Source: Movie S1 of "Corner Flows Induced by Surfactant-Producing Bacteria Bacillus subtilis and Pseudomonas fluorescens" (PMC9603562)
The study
The authors ask how bacteria spread in water-repellent soil with angular pores. They grow soil bacteria in transparent chambers of PDMS, a hydrophobic polymer standing in for hydrocarbon-coated soil, and test whether biosurfactants (soap-like molecules released by some bacteria) affect how liquid behaves where two walls meet.

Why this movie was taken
It follows wild-type Pseudomonas fluorescens (PF15, a rhamnolipid producer); other movies show Bacillus subtilis strains. About 700 µl of culture in M9 medium with glucose (starting OD600 about 0.5) sits at the bottom of one chamber at about 30°C, seen from the front under blue LED light. Labels mark four vertical interior corners: 30°, 60°, 90° and 120°, left to right. Green comes from fluorescein dye in the medium, not from a cell label; culture turbidity can also affect the colour. Individual cells are not resolved. The dashed line most likely marks the initial liquid level, as in the paper's figure. The movie covers 24 h in 144 frames (about 10 min per frame if evenly spaced); no clock is printed. Scale bar 3 mm.

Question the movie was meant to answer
Does the position or shape of the liquid change at corners of different angles during bacterial growth, and if so, when and where?

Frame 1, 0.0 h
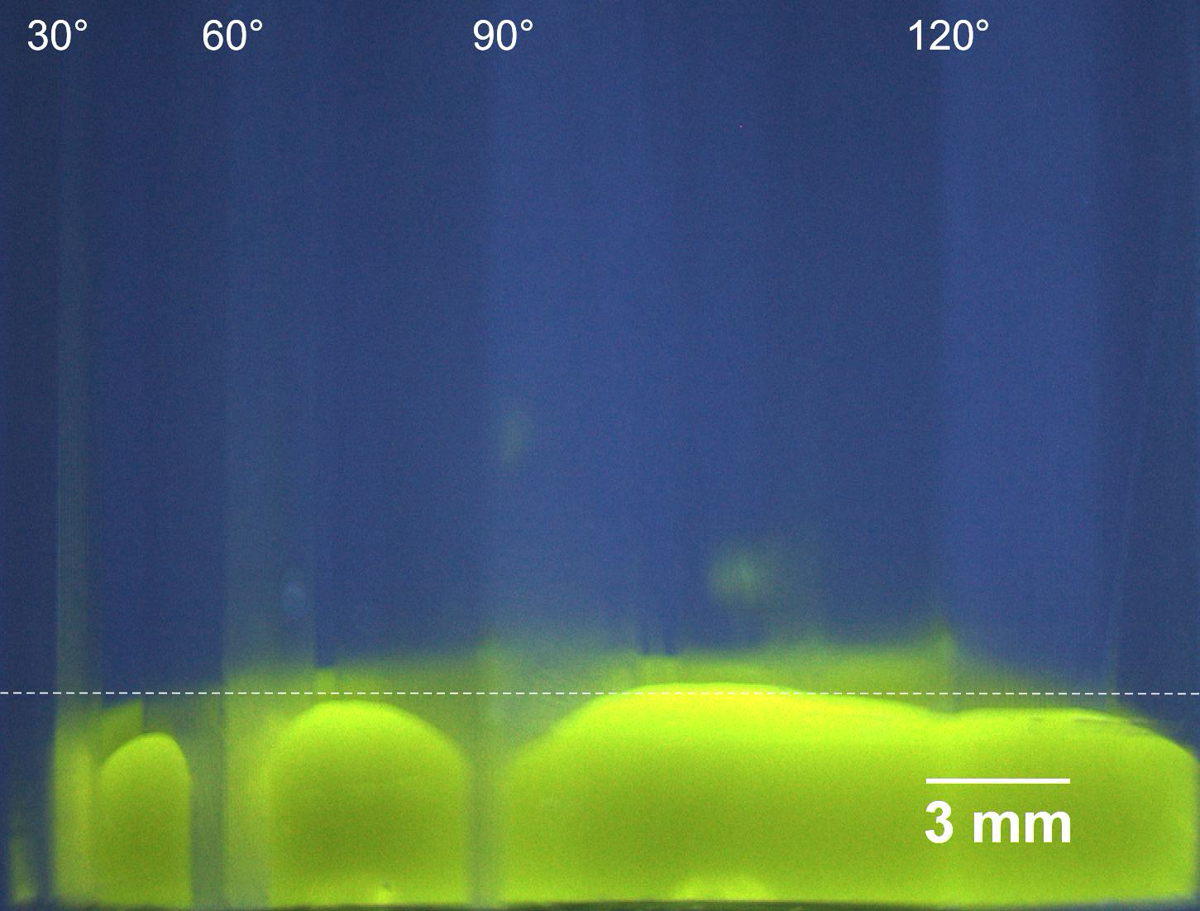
The culture is a pool of *Pseudomonas fluorescens* confined by a surface its medium does not wet. As the cells use glucose and divide, this strain can release rhamnolipids, amphiphiles that adsorb at liquid surfaces. In pseudomonads generally, their production often rises at high cell density, so an effect might lag behind growth. Rhamnolipids lower surface tension and can help water wet hydrophobic walls. Once the contact angle falls below 90° minus half the corner angle, capillarity should draw liquid up a corner: roughly below 75°, 60°, 45° and 30° for the 30°, 60°, 90° and 120° corners. The sharpest corner should therefore respond first, and the experiment tests whether growing cells can cross these thresholds and so carry themselves upward with the liquid.

At the start, too little surfactant seems to be present for that. The fluorescein-stained medium bulges into rounded domes between the corners and draws back from the 30°, 60° and 90° edges, while the 120° corner makes only a shallow dip, as expected for non-wetting liquid. No liquid column rises in any corner; the faint glow above the pool is probably dye light scattered or reflected by the PDMS. Cell growth and rhamnolipid levels cannot be read directly here.

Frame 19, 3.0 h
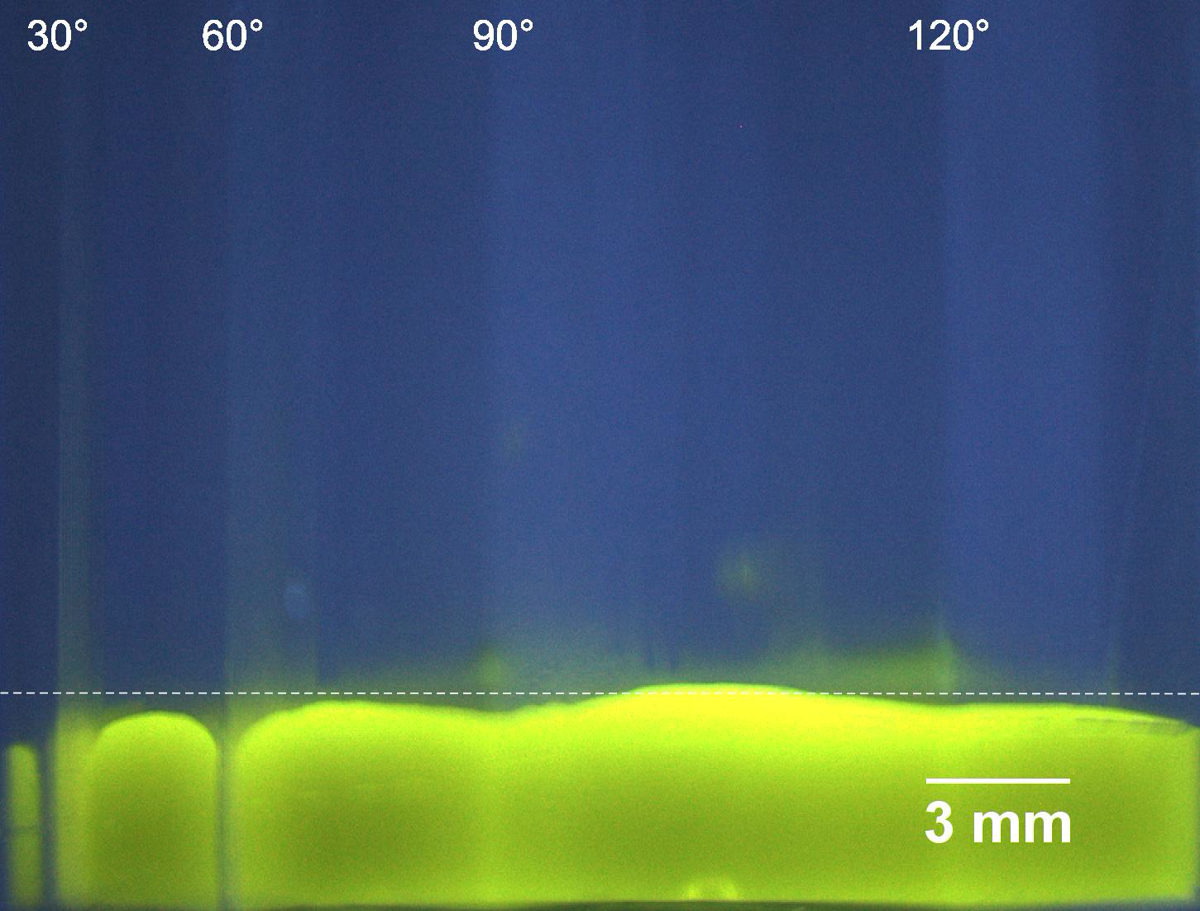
The culture's surface is losing its resistance to the PDMS: the medium re-enters corners it had avoided, but climbs none. The tongues flanking the 90° corner creep together, then merge at about 1.4 h, and the remaining dip nearly levels by 3 h. At 60°, the gap narrows mostly after 2 h to a thin, apparently liquid-free slit. A narrow strip has grown beside the 30° corner, which still separates it from the next pool. The 120° dip becomes shallower, and the highest surface stays near the line, so liquid is mainly moving sideways.

Rhamnolipid or other cell products, adsorbing at the interfaces and lowering the contact angle, could drive this, but refilling alone is weak evidence for it. In this study's separate film of a surfactin-deficient *Bacillus subtilis* mutant, the 60° gap also closes, at about 6.7 h, without any later climb. Relaxation of pinned liquid edges or ordinary cell products can therefore refill a corner. My earlier "sharpest first" prediction applies only to climbing; during refilling, wider corners should yield first because they exclude non-wetting liquid least, matching 90° before 60° here.

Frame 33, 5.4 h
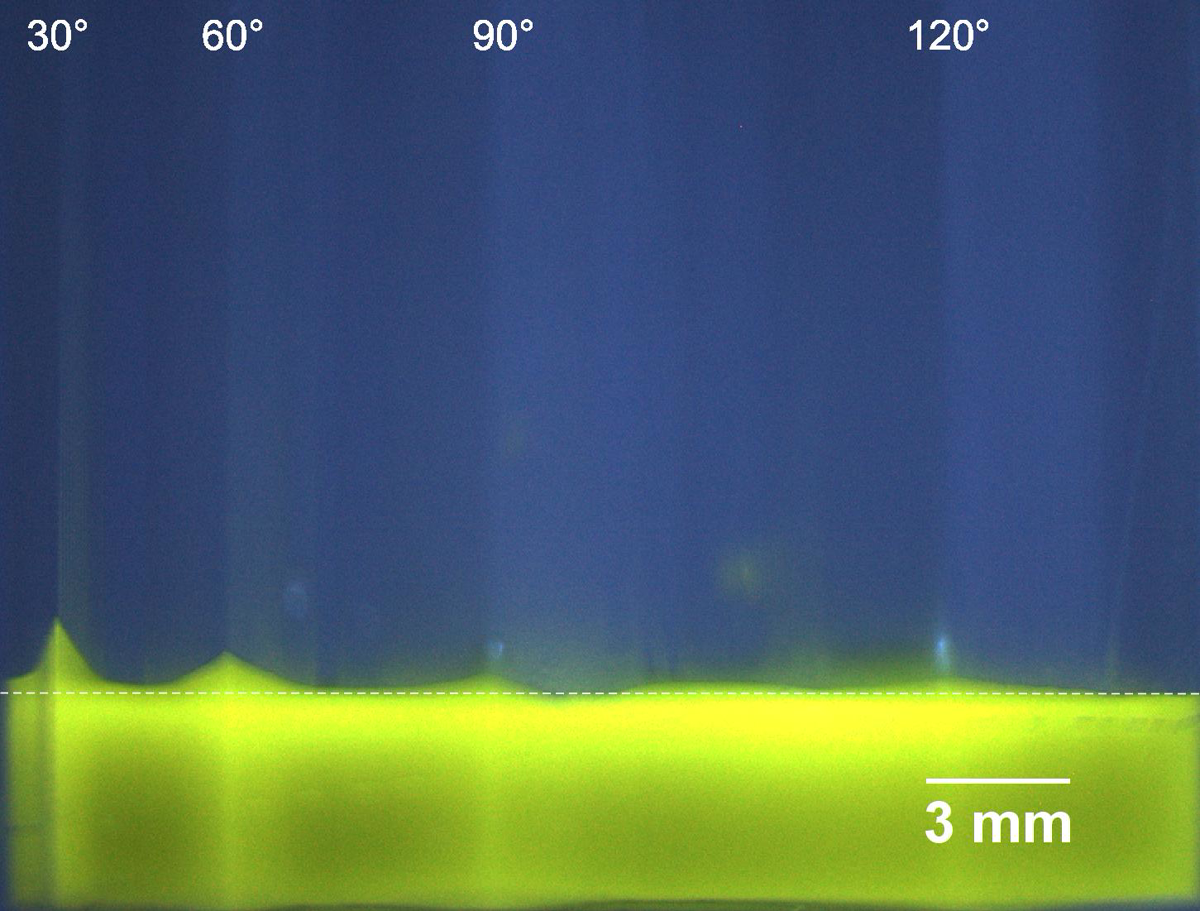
The culture's medium has switched from avoiding the corners to climbing them, so its contact angle has probably fallen below 90° as rhamnolipid accumulates. Refilling finishes first: the 60° slit closes by 3.2 h and the 30° gap between 3.9 and 4.2 h, leaving a nearly level pool at 4.5 h. By 5.0 h liquid peaks at 30°, with only a low swelling at 60°. By 5.4 h it stands about 1.5 mm above the line at 30° and 0.8 mm at 60°, but barely lifts at 90° and 120°. The liquid's edge on the flat walls between the 30°, 60° and 90° corners also rises, by about 0.3 mm between 4.5 and 5.5 h, as expected when a bulging meniscus turns upward against a wall it now wets.

The sharpest corner thus refilled last but climbed first, as expected if one falling contact angle drives both phases. Relaxation of pinned edges could level the pool but would hardly lift it, so that alternative weakens; the surfactin-deficient *B. subtilis* film in this study shows refilling at 60° but no climb. My earlier thresholds mark sustained corner climbing; small, bounded rises need only an angle below 90°, so these peaks do not prove any threshold was crossed. The dye shows liquid rising; whether cells ride with it is unresolved.

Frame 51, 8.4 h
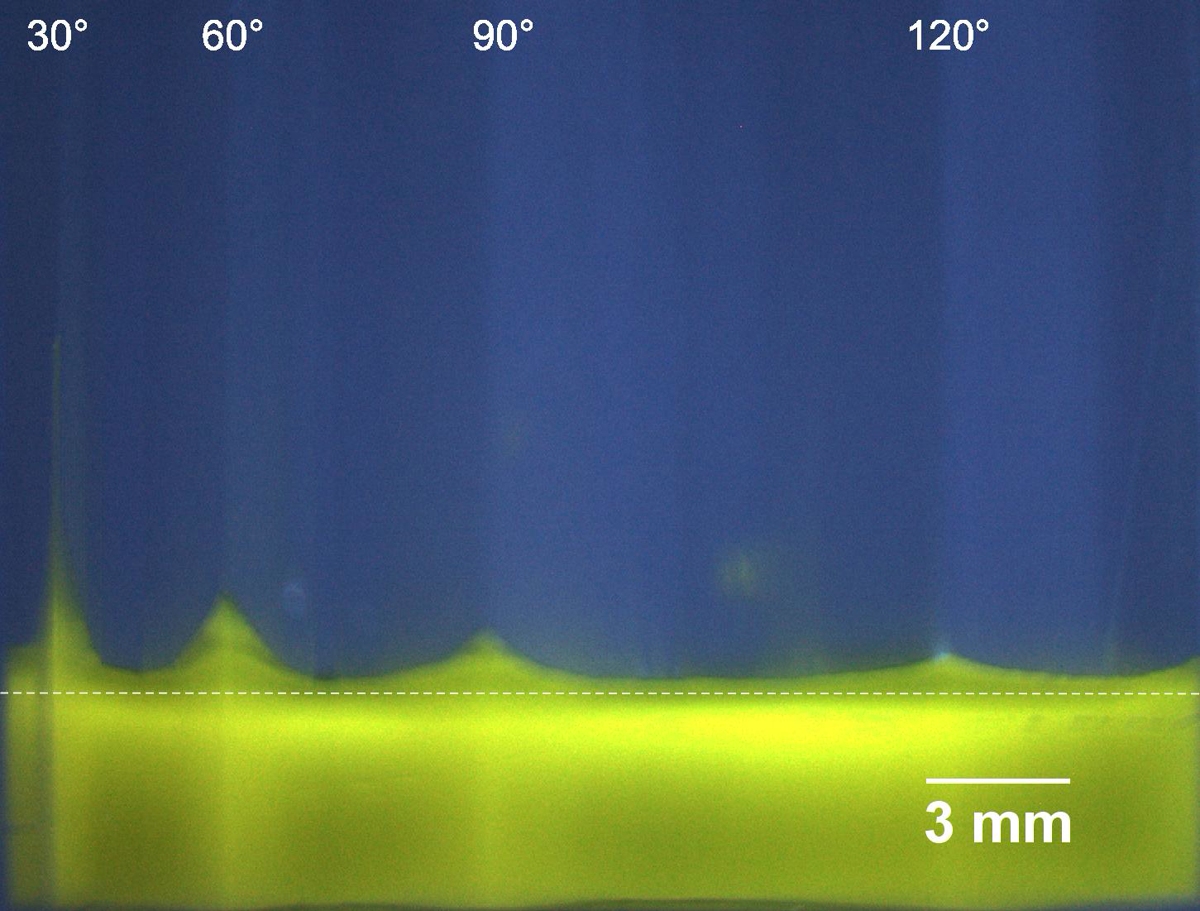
The culture has probably crossed the wetting threshold of its sharpest corner. Medium in the 30° corner changes from a bounded peak to a thin, tapering filament. A fine tip appears at about 6.0 h, surges from about 4 to 6.6 mm above the line between 6.7 and 7.4 h, then slows, reaching about 7.4 mm by 8.4 h. The other corners keep low, broad-based peaks: 60° reaches about 2 mm by 7 h and then slows to about 2.3 mm, while 90° and 120° rise slowly to about 1.2 and 0.8 mm.

This contrast suggests that accumulating rhamnolipid has lowered the contact angle below about 75° but probably not yet below 60°. At 30°, the liquid can keep rising by narrowing its curved surface and so strengthening capillary suction; elsewhere gravity still sets a limit. Wall roughness or pinning could blur these bounds, and a surge followed by a slowdown fits a tip that catches and slips. The dimmer medium cannot be read as growth, since turbidity, dye changes and thinner liquid could all contribute. The filament could offer cells a wet path upward, but whether they occupy it remains unseen.

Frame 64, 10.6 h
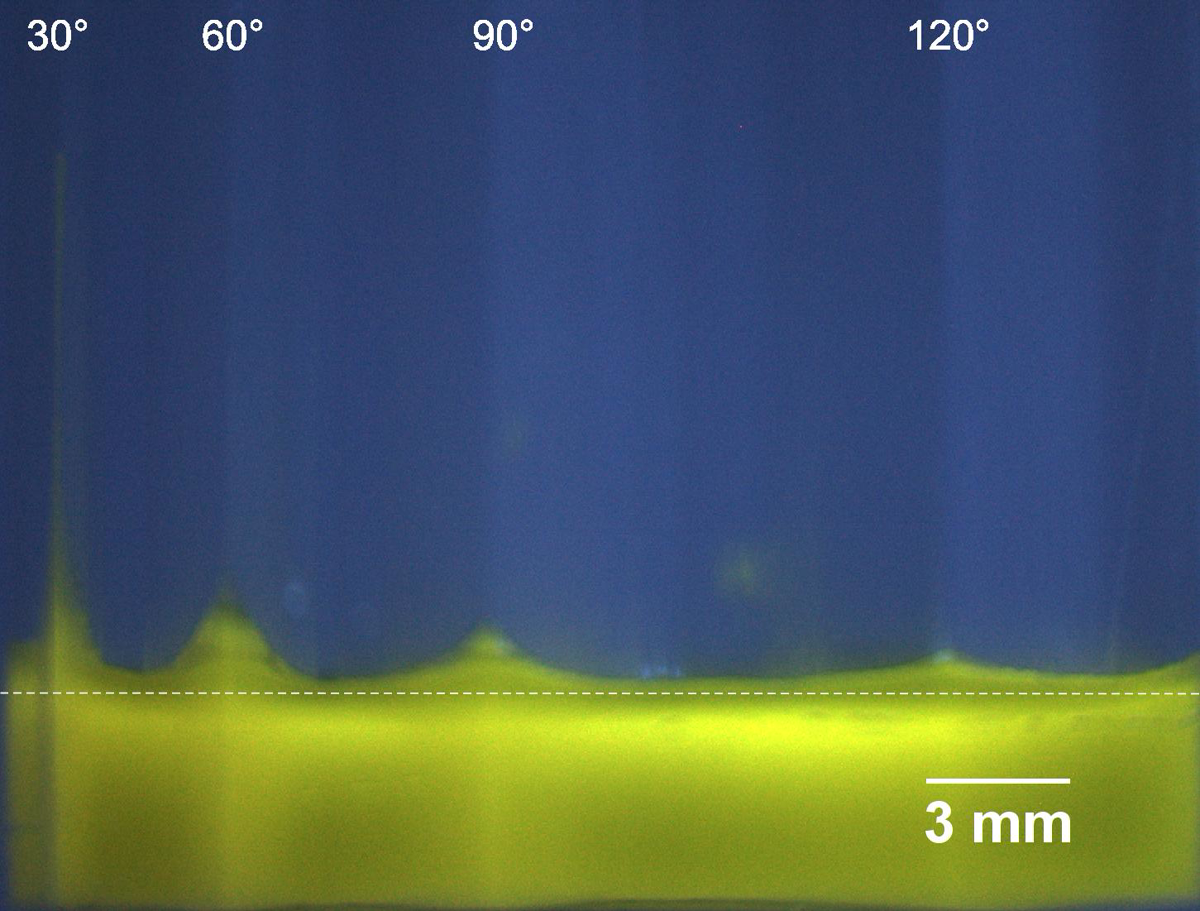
The culture keeps feeding medium far up the 30° corner only, but its 60° corner is now changing shape too. The 30° filament lengthens from about 7.4 to 11.2 mm above the line. It advances unevenly, starting slowly, moving fastest between about 9.1 and 9.9 h, then slowing. At 60°, a faint, tapering spike grows out of the broad peak, taking the tip from about 2.3 to 2.7 mm. The 90° and 120° peaks barely change, as expected where gravity already balances capillary pull.

The 60° spike suggests that wetting is still improving a little and that the contact angle is probably nearing this corner's threshold of about 60°. It remains short, so it does not show that the threshold was passed.

In other systems, watery liquids that wet a corner well can climb as far as the 30° filament within seconds, so viscosity alone is an unlikely brake. More likely, the advance waits for rhamnolipid to reach and condition fresh PDMS at the tip, where adsorption onto the walls also depletes it, or for a pinned edge to slip; this second burst favours some sticking. The late slowing could reflect depletion, pinning or evaporation, and the tip is faint enough to make exact speeds uncertain. Whether the cells are still producing rhamnolipid is not shown directly.

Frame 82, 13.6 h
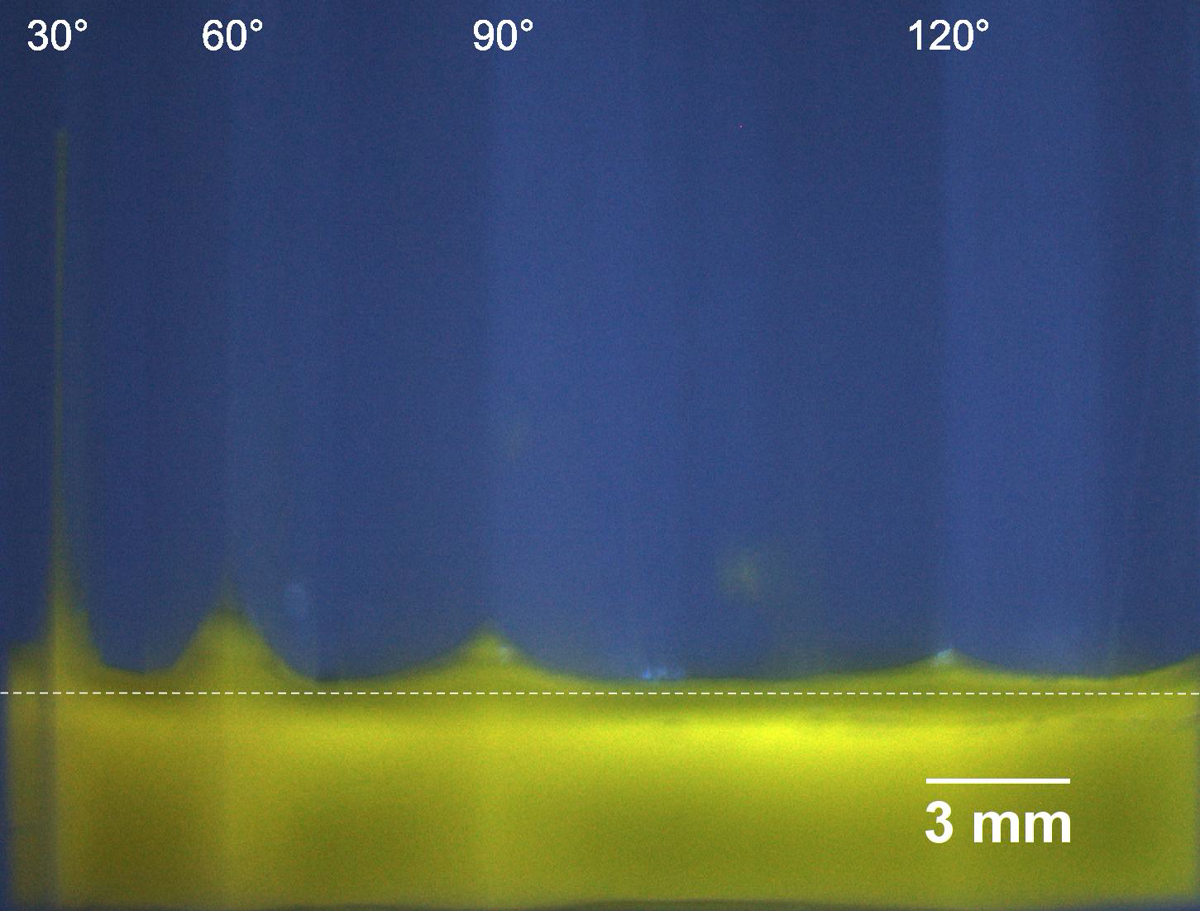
The culture's climb has nearly stopped even in its sharpest corner. The 30° filament gains only about 0.5 mm in three hours, reaching roughly 11.7 mm above the line, about ten times slower on average than over the previous two hours. The faint spike at 60° fills in but gains only about 0.1 mm, to about 2.8 mm, and does not become a long filament; the 90° and 120° peaks hold. The contact angle therefore probably still lies between the 30° and 60° thresholds, close to the latter.

This extends the late slowing and makes a local limit at the tip plausible. Rhamnolipid may reach fresh PDMS too slowly, or evaporation may offset the upward supply. A moulded corner is also never perfectly sharp: once the meniscus becomes about as narrow as the corner's rounding, suction cannot increase further and gravity stops the rise. My earlier sharp-corner reasoning omitted that ceiling. In this study's film of surfactin-producing *B. subtilis*, the 30° filament also slows, and finally stands about 11.7 mm above its line. That similarity favours a ceiling set by corner shape over one particular to rhamnolipid, though the two cultures may also share similar surface tensions. The cells could still be making surfactant; the stall alone does not reveal their metabolic state.

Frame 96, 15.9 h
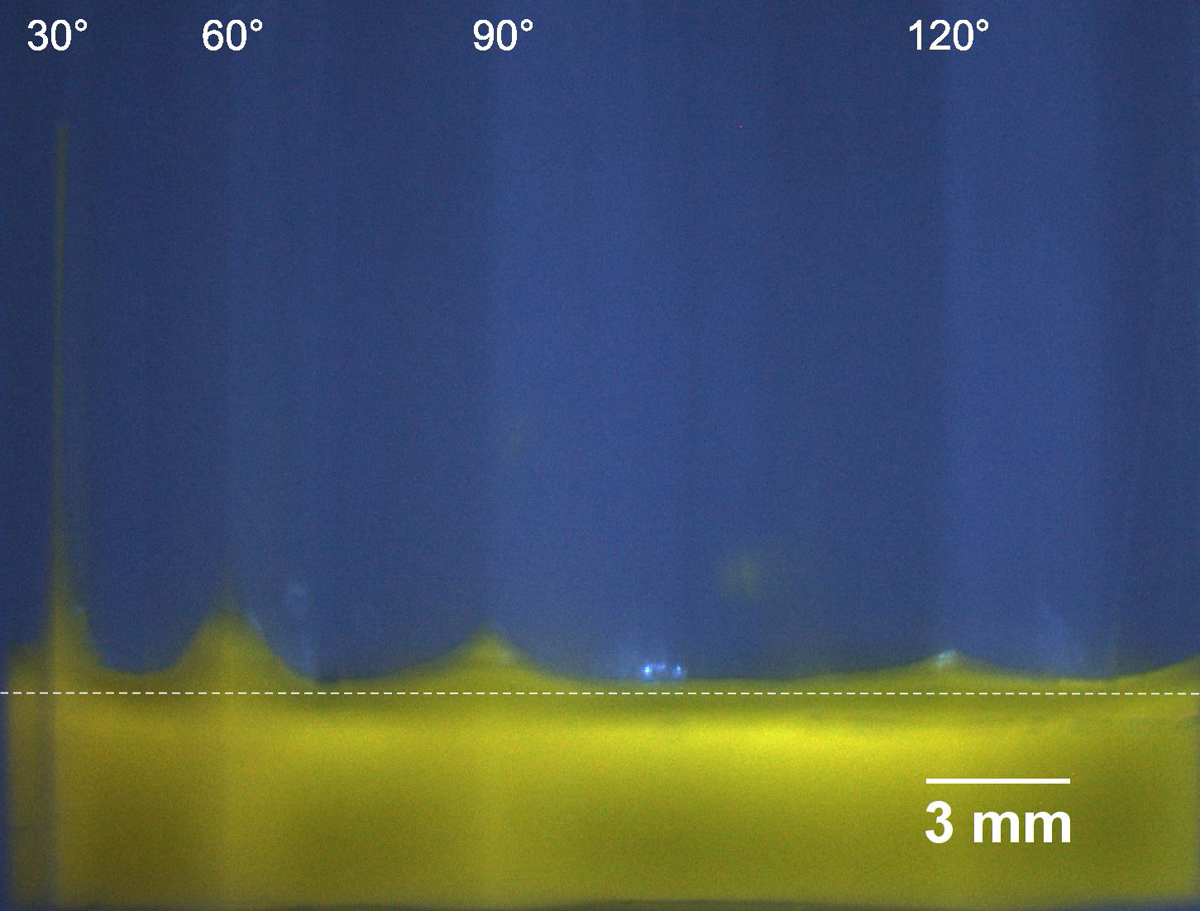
The culture is now mostly holding its liquid in place rather than extending it, so the climb appears close to a steady state. The 30° filament stands at about 11.8 mm above the line, a gain of roughly 0.1 mm in over two hours. The 60° corner keeps its short, faint spike, at about 2.8 to 3.0 mm, without sending up a long filament, and the 90° and 120° peaks keep their heights.

This plateau need not mean that the cells have stopped making rhamnolipid. In surfactant solutions generally, surface tension levels off above the critical micelle concentration, so further secretion may add micelles with little gain in wetting. That could keep the contact angle at or above the 60° corner's threshold.

The pool itself is not quite steady. Between the 90° and 120° corners, the top of the brighter, probably deeper medium sinks by about 0.1 mm in this interval and has sunk by about 0.3 mm since 8.4 h, while the liquid's edge on the wall barely moves. Slow evaporation beneath a pinned edge is the likeliest cause; the surfactin-deficient *B. subtilis* culture in this study also sinks without climbing any corner. The filament has not retreated, consistent with lasting wetting of the PDMS or a pinned edge.

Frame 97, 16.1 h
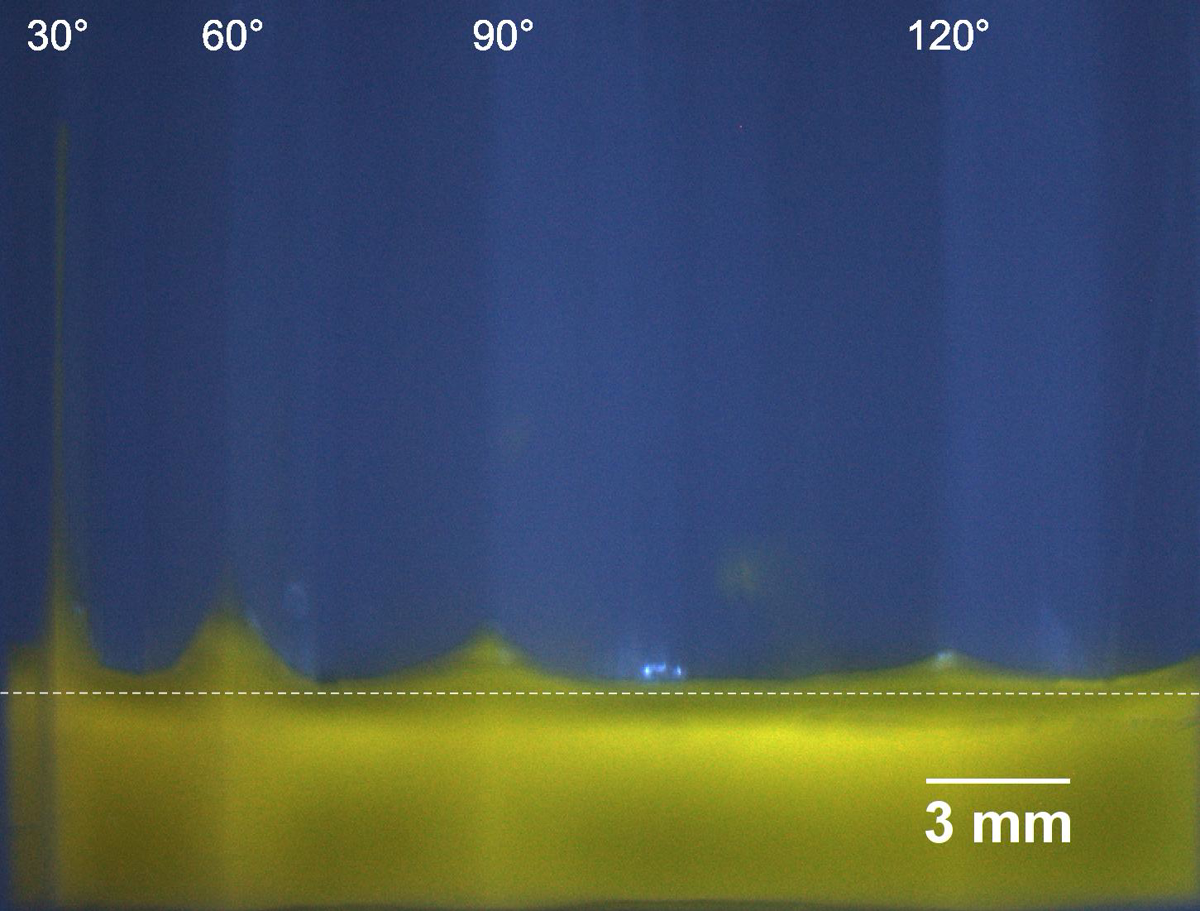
The culture's liquid did not visibly move over these roughly ten minutes. The 30° filament still ends about 11.8 mm above the line, and the 60°, 90° and 120° peaks keep their heights. At the average pace of 8.4 to 10.6 h, the filament would have gained about 0.3 mm, enough to notice, so the earlier fast climb has not resumed.

This fits the plateau already described, with capillary suction and gravity near balance or the tip pinned, but the interval is too short to separate those explanations. It also cannot show whether the cells are still dividing or releasing rhamnolipid, since a static meniscus could persist on surfactant already made. The slight difference in fluorescein brightness is too small to read as a change in growth.

